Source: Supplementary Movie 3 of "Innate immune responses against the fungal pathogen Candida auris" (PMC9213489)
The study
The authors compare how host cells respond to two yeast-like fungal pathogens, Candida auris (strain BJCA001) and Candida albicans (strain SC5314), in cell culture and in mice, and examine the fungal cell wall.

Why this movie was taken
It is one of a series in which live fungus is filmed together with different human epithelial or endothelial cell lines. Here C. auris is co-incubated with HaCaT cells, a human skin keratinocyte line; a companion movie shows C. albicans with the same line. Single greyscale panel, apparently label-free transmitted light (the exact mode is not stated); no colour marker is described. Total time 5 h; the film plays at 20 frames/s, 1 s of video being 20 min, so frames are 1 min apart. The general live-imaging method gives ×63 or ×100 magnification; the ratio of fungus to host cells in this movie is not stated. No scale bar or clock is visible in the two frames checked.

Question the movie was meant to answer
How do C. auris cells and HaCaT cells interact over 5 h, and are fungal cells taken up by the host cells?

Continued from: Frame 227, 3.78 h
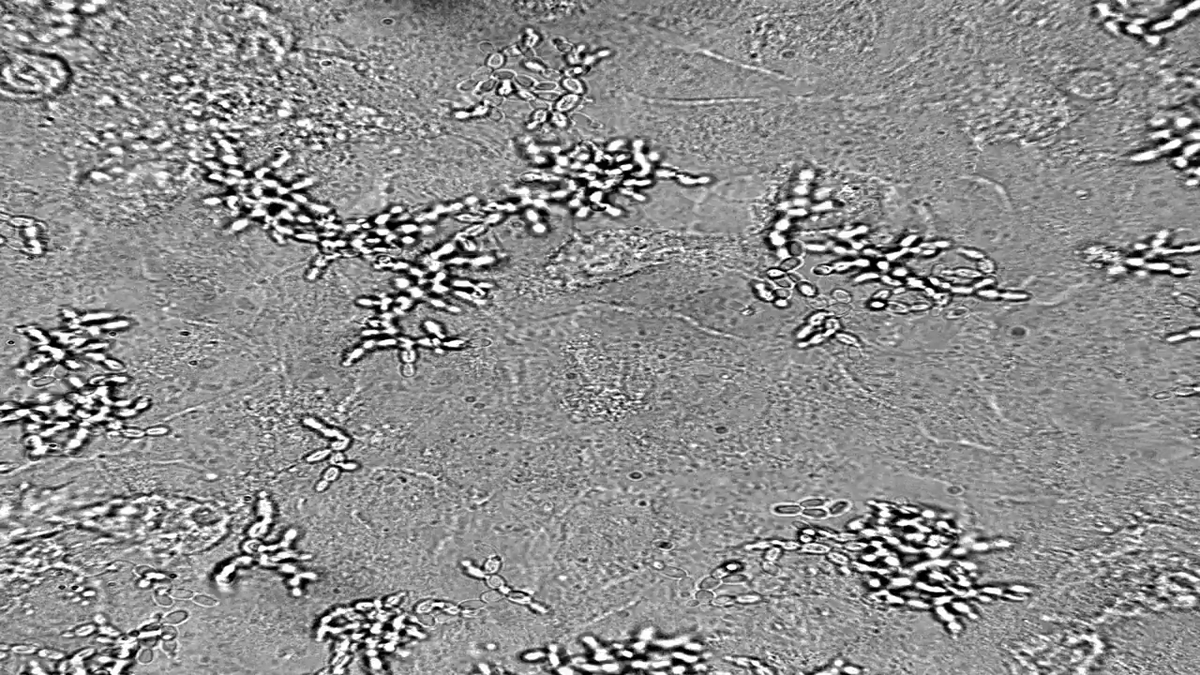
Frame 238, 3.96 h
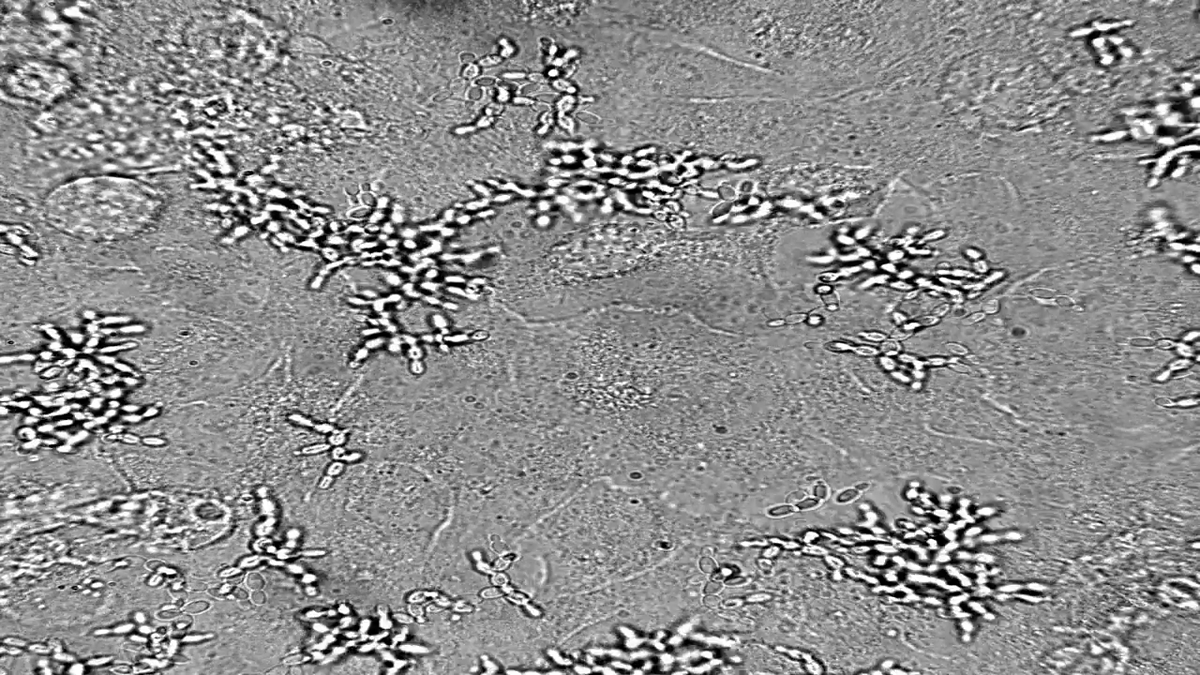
*C. auris* aggregates are now trading whole branches. An arm of the right-hand aggregate tips from upright to flat by 3.81 h, breaks away, crosses the gap and reaches the central aggregate by 3.88 h, lying closely alongside it at 3.96 h. The branch travels intact, which fits strong links between undivided daughters and weaker, probably adhesin-based or mechanical, contact between groups. Its parent aggregate loosens into smaller pieces, while the two left-edge aggregates close into one pile. At lower right, the clump fans out its chains within minutes, too fast for budding, so existing branches are probably unstacking.

A keratinocyte below the upper-left granular area gains a sharp, oval border by 3.93–3.96 h, perhaps through rounding, swelling or a large bleb. The border encloses no evident yeast, and one such change does not establish fungal damage. The ridge beneath the granular central keratinocyte lengthens, consistent with continuing edge remodelling. No uptake or hyphae are evident.

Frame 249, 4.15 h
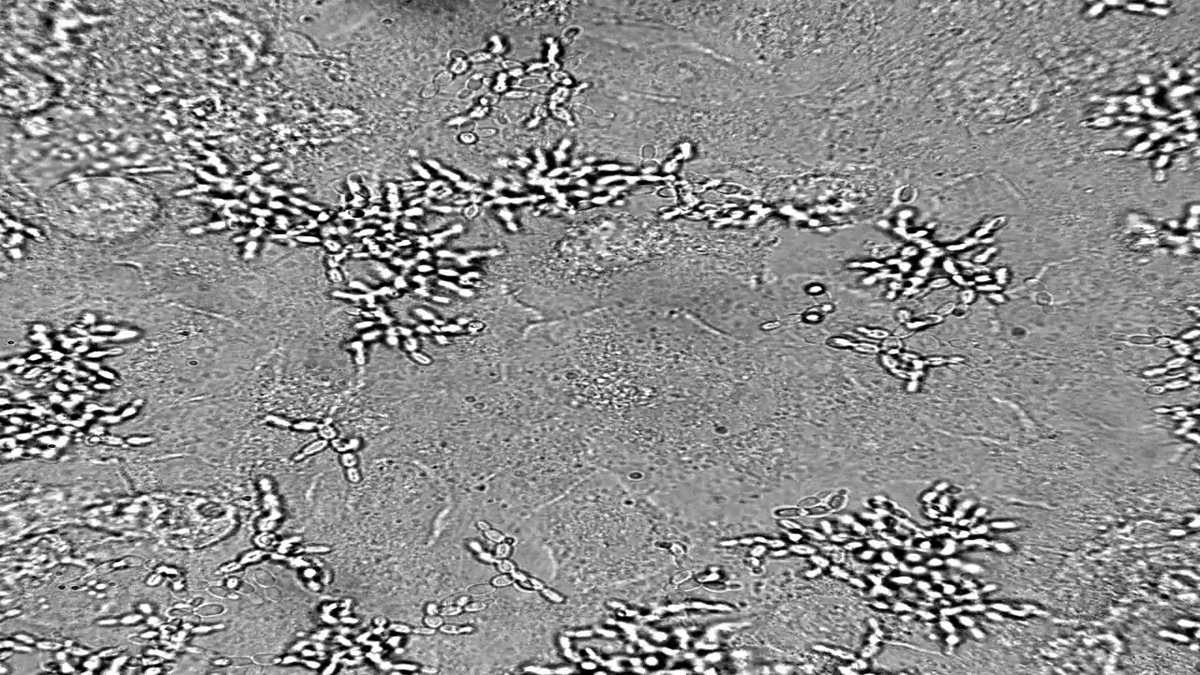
*C. auris* clusters keep turning and rejoining as coherent pieces. The right-hand aggregate almost meets the branch it gave up at about 4.08 h, then swings into a compact, many-armed star by 4.15 h and leaves a gap. Meanwhile the central aggregate presses against the left-of-centre pile, and its right-hand arm tips up. Moves over minutes point to rotation and weak contact, although the many constricted arms still fit earlier budding with incomplete separation. At lower right, a short free chain drifts against the clump's edge.

A few yeasts stay beside a thin forked keratinocyte process to the right, turning repeatedly. They are probably tethered or trapped there, and this turning argues against tight engulfment.

The keratinocyte with the oval border stays rounded throughout, its edge only softening in places. It neither bursts nor respreads, which fits sustained rounding, as before a division, better than a passing bleb or lysis. The ridge beneath the granular central cell now shows as shorter segments, consistent with ordinary edge remodelling. Uptake and hyphae remain unseen.

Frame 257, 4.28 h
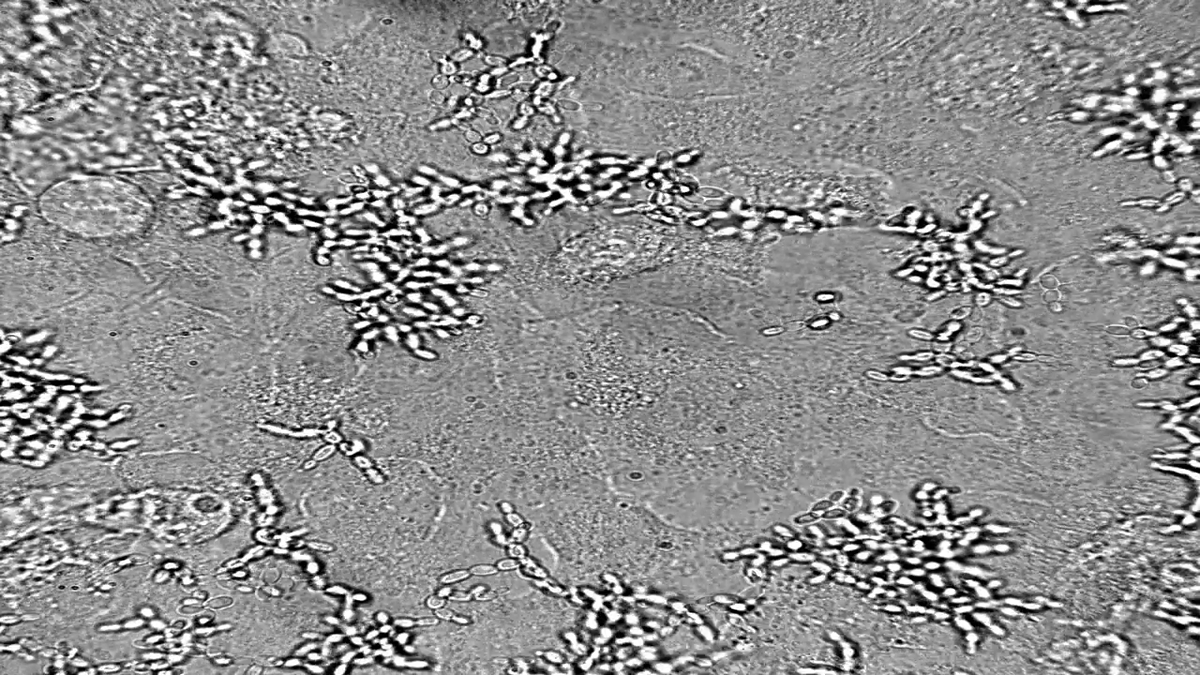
*C. auris* is extending its network again, with existing chains acting as bridges. At the lower edge, the bottom-centre clump and a slender branched chain close their gap by about 4.20 h and stay in contact through 4.28 h. To their left, the lower end of another branched chain, separate from the bent chain by its ridge, comes up against a neighbouring clump, touching and parting within minutes. The right-hand star turns until its near arm almost touches the chain over the granular keratinocyte, largely reversing the gap at 4.15 h. Such fast joining fits drift and weak wall contact; budding probably supplied the chains earlier. Elsewhere, the left-of-centre pile folds in its lower branch, while the left-edge pile slides away without spilling cells, so its internal links hold.

The rounded left-hand keratinocyte sharpens its border and by about 4.26 h shows a thin straight bar across its middle. Chromosomes lined up on a metaphase plate and seen edge-on would look like this, so the rounding is probably mitotic rather than a bleb or lysis, although a membrane fold is not excluded without a DNA marker. Thin keratinocyte ridges still appear away from yeasts. Neither uptake nor hyphae are evident.

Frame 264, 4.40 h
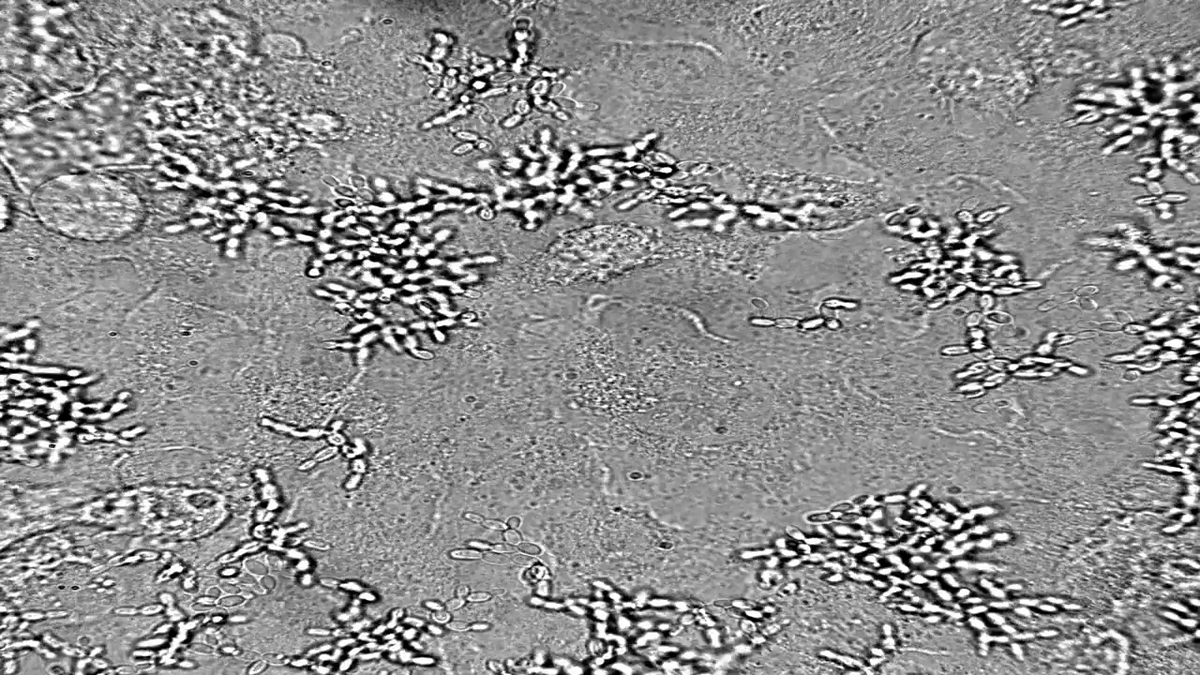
*C. auris* keeps one side of its network joined while the other side opens, which again shows weak, uneven contact between groups. The upper-left, left-of-centre and central aggregates stay connected throughout. The right-hand star, however, turns away from the chain over the granular keratinocyte and leaves a clear gap by 4.38–4.40 h. Below the star, a branched group slides outward but stays close to the star through a short run of yeasts from about 4.35 h. At bottom centre, the slender chain folds up within minutes, leaving a compact knot and a loose, faint spray of ovals. The small group by the central ridges flattens into a continuous chain. Both changes fit tipping and uncovering of existing daughters, not budding.

A thin keratinocyte strand emerges between the left-of-centre pile and the granular area below, probably a membrane fold or stretched process; its contact with yeast could be overlap. Another hooked ridge sharpens away from yeasts. The rounded keratinocyte keeps both its oval border and the straight bar across its middle, as a cell waiting in metaphase would. No engulfment or hyphae are evident.

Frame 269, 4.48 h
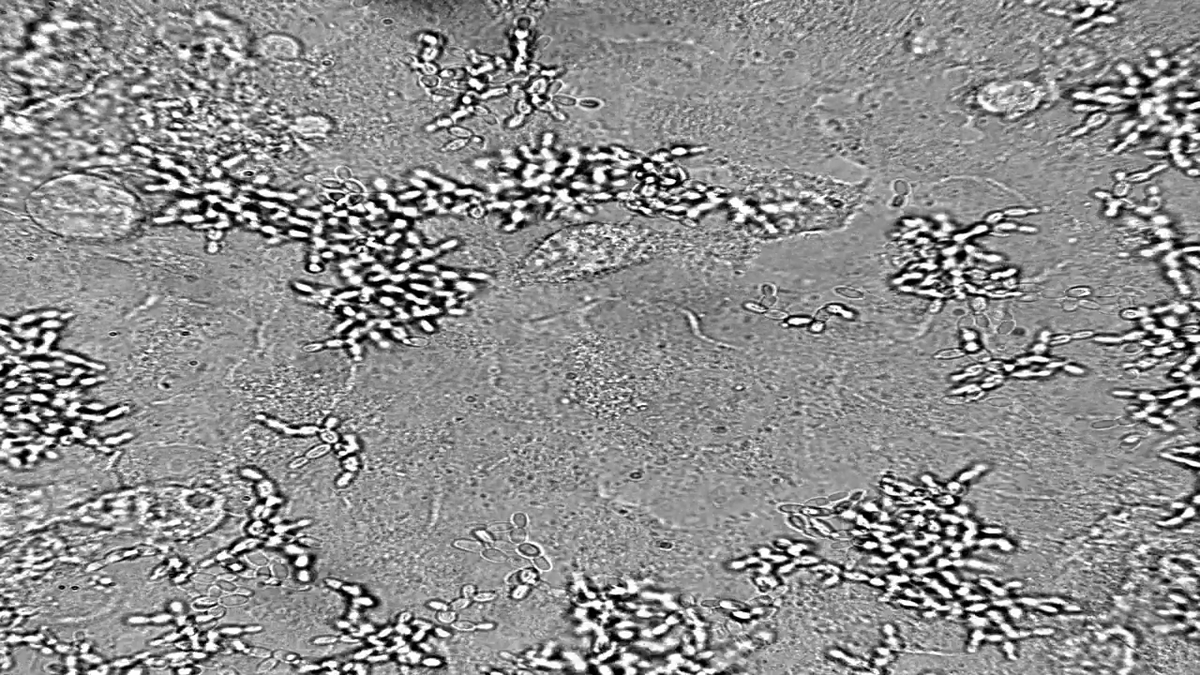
The large, sharply bordered keratinocyte at the left is most likely in metaphase. The thin bar across its middle holds its place and stays distinct through 4.48 h, as a chromosome plate seen edge-on would, while the cell stays round. No separating chromosomes or furrow are visible yet, and without a DNA marker a membrane fold remains possible. If this is mitosis, the host cell is still cycling beside dense fungus.

At upper right, another granular keratinocyte contracts within about five minutes into a small, bright-edged body. This could be retraction, rounding or early death; nearby yeast does not prove a fungal cause.

*C. auris* keeps rearranging: the bottom-centre clump curls into a ring by 4.43 h, freeing the neighbouring spray, while an arm below the star reaches the right-edge aggregate. These shifts are too fast for budding. Uptake and hyphae remain unseen.

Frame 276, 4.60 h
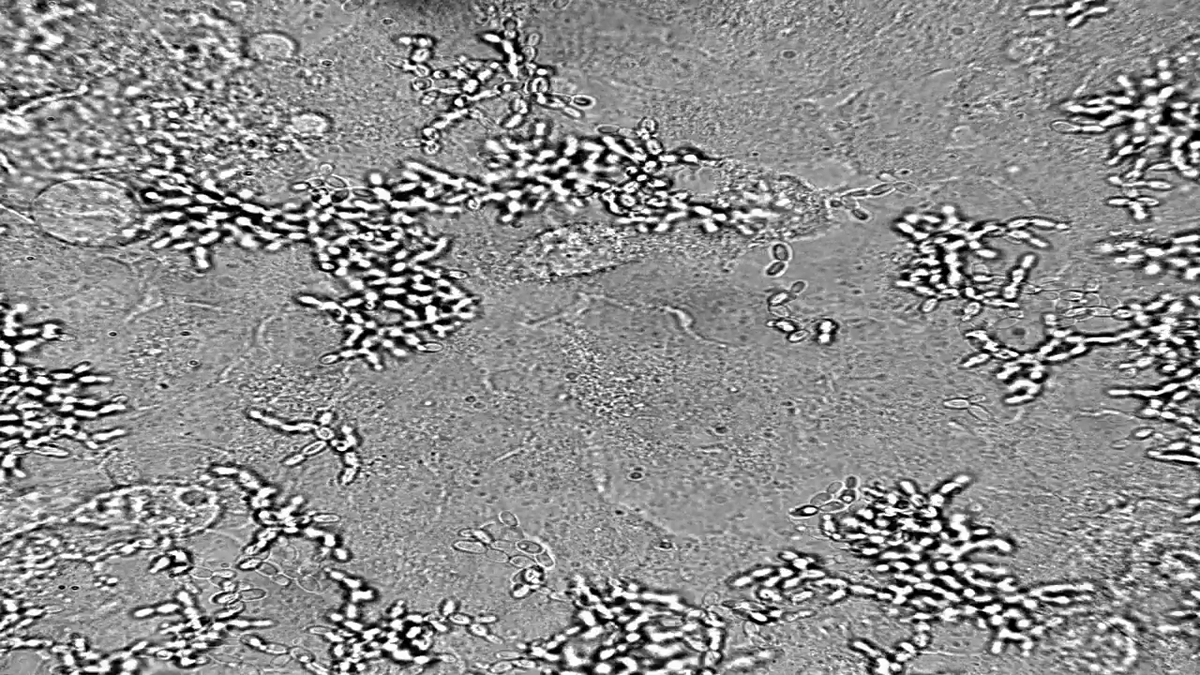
*C. auris* is redistributing small groups while its larger clusters loosen, so contacts between groups remain weak. A mother–bud pair left of the right-hand star travels to the tapered end of the granular keratinocyte beneath the central aggregate by about 4.55 h. Other small groups drift close, and a short chain lies at that tip by 4.60 h. Arrival this fast means drift and lodging, not budding; the tip may trap yeasts, but no membrane closes around them. The left-edge pile opens a gap between its upper branch and the rest by 4.55 h, so its links are less secure than I suggested at 4.28 h. The right-hand star also opens into separate arms, while the bent chain stays put.

The contracted keratinocyte at upper right shifts and loses its bright edge from about 4.52 h, probably because it is poorly attached and leaving focus; death is unproven. At the edge of the coarsely granular upper-left area, two smooth rounded bodies bulge out and stay, probably blebs, so local injury there is possible. The rounded keratinocyte keeps its plate-like bar to 4.60 h, with no separating chromosomes or furrow yet. Uptake and hyphae remain unseen.

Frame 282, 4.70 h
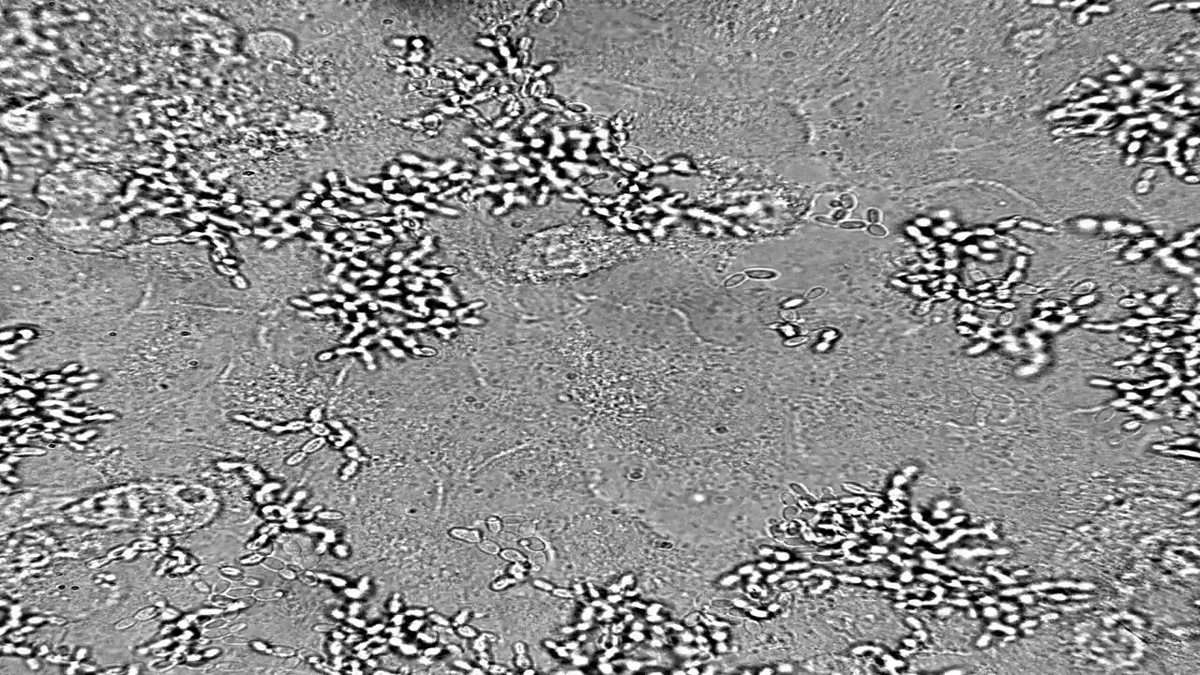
The rounded left-hand keratinocyte divides. Its single plate breaks up at about 4.62 h, two parallel bars lie well apart by 4.65–4.67 h, as chromosome sets do in anaphase, and by 4.70 h the cell has lengthened along that axis and a furrow pinches in from its side between an upper and a lower half. Plate, paired bars and furrow in this order within about six minutes make mitosis far more likely than collapse or a focus change, and show that this host cell still cycles beside dense fungus.

One *C. auris* pair gives the best candidate for uptake so far. Below the right-hand branched group, a thin curved border appears beside the pair at 4.62 h and loops around it by about 4.65 h, while the yeasts fade but stay put. A keratinocyte ruffle or cup could be closing around them, but a membrane fold lying over them or yeasts leaving focus would look similar, so internalisation is unproven.

Fungal contacts still change quickly: the arm below the star releases the right-edge aggregate by 4.62 h, draws in beside the star, then nearly meets that aggregate again. The upper central aggregate settles against the central one. Weakly held groups are shifting; no hyphae appear.

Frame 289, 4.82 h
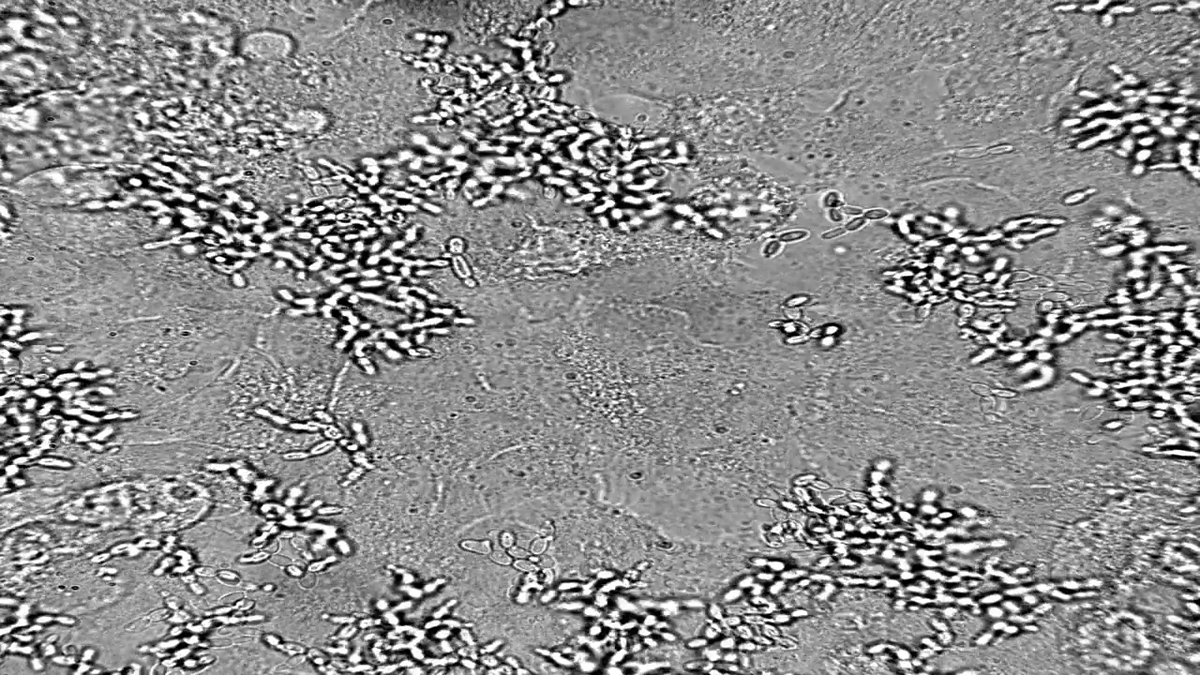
The left-hand keratinocyte completes its division: a dark cleft runs between the two halves by about 4.73–4.75 h, leaving two granular daughters lying against each other. They then respread, as daughter cells do after mitosis; the lower one flattens and loses contrast by about 4.8 h, while the upper one stretches into a tapered body. From the first rounding, the whole division has taken a little under an hour, so nearby yeast has not visibly stopped it. Nearby, a thin strand between the left-of-centre pile and the bent chain becomes more distinct, probably a keratinocyte fold or retraction fibre.

The best uptake candidate weakens: below the right-hand branched group, the curved border is still there at about 4.77 h, but by 4.82 h the faint yeasts are outlined again and the loop around them is no longer clear. A passing ruffle, membrane fold or focus change now fits better than completed engulfment.

*C. auris* again swaps contacts within minutes. The short chain by the granular keratinocyte's tip shifts away to meet the star, so that tip held it only briefly. The right-edge aggregate draws in its upper arm while touching the branched group below, and yeasts fill the gap between the two lower clumps. Such speed fits drift and tipping, not budding. No hyphae appear.

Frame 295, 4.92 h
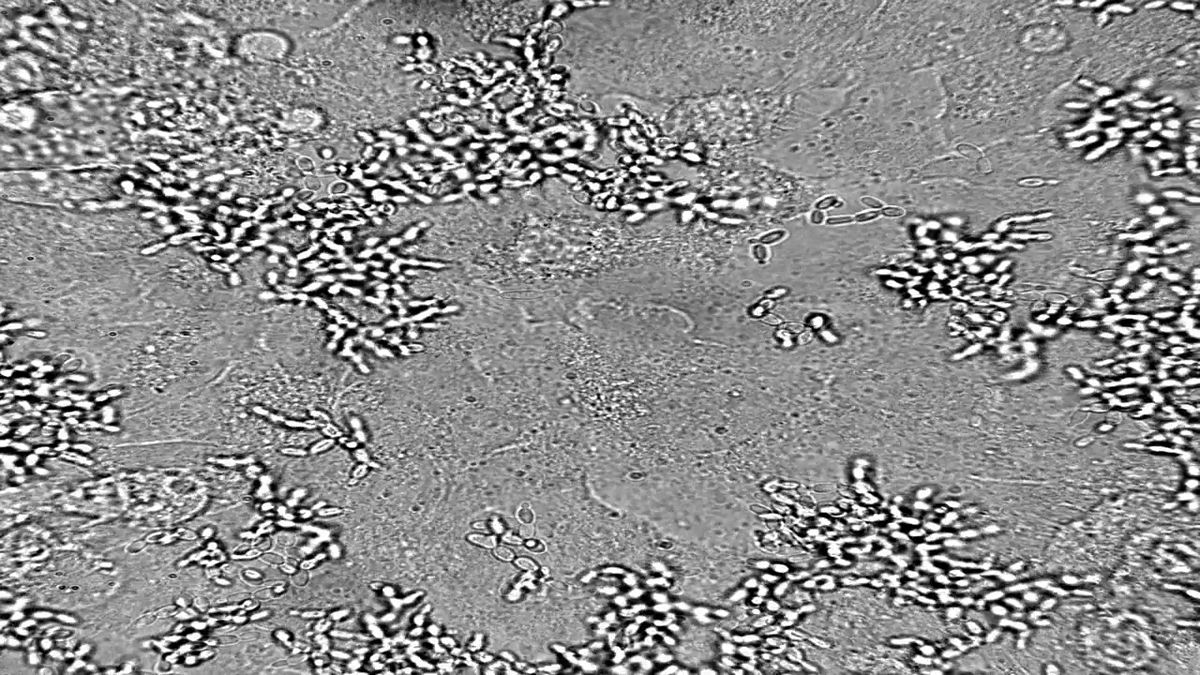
*C. auris* groups are again parting along weak contacts while the chains within them stay whole. The central aggregate's right-hand part loosens from about 4.87 h and forms a partly separate branched group by 4.92 h. The chain touching the star slips back within a minute and remains slightly apart. At bottom centre, the small loose group draws clear of the larger clump and flattens into a branched array, and a few yeasts by the central ridges spread into an open chain. These moves fit drift and tipping, not budding.

The yeasts that were the uptake candidate flicker in place: they fade by about 4.85 h, are outlined again at 4.88 h and are barely visible at 4.92 h. Tipping in and out of focus explains this, and no border surrounds them, so they give no support for internalisation.

The keratinocytes still reshape their edges: the strand above the bent chain bends and then fades, while a thin ridge sharpens above the tapered daughter cell, away from yeasts. That daughter stretches thinner and its flatter sister merges into the spread layer, so both appear to be reattaching after division. No hyphae or widespread host-cell lysis appear.

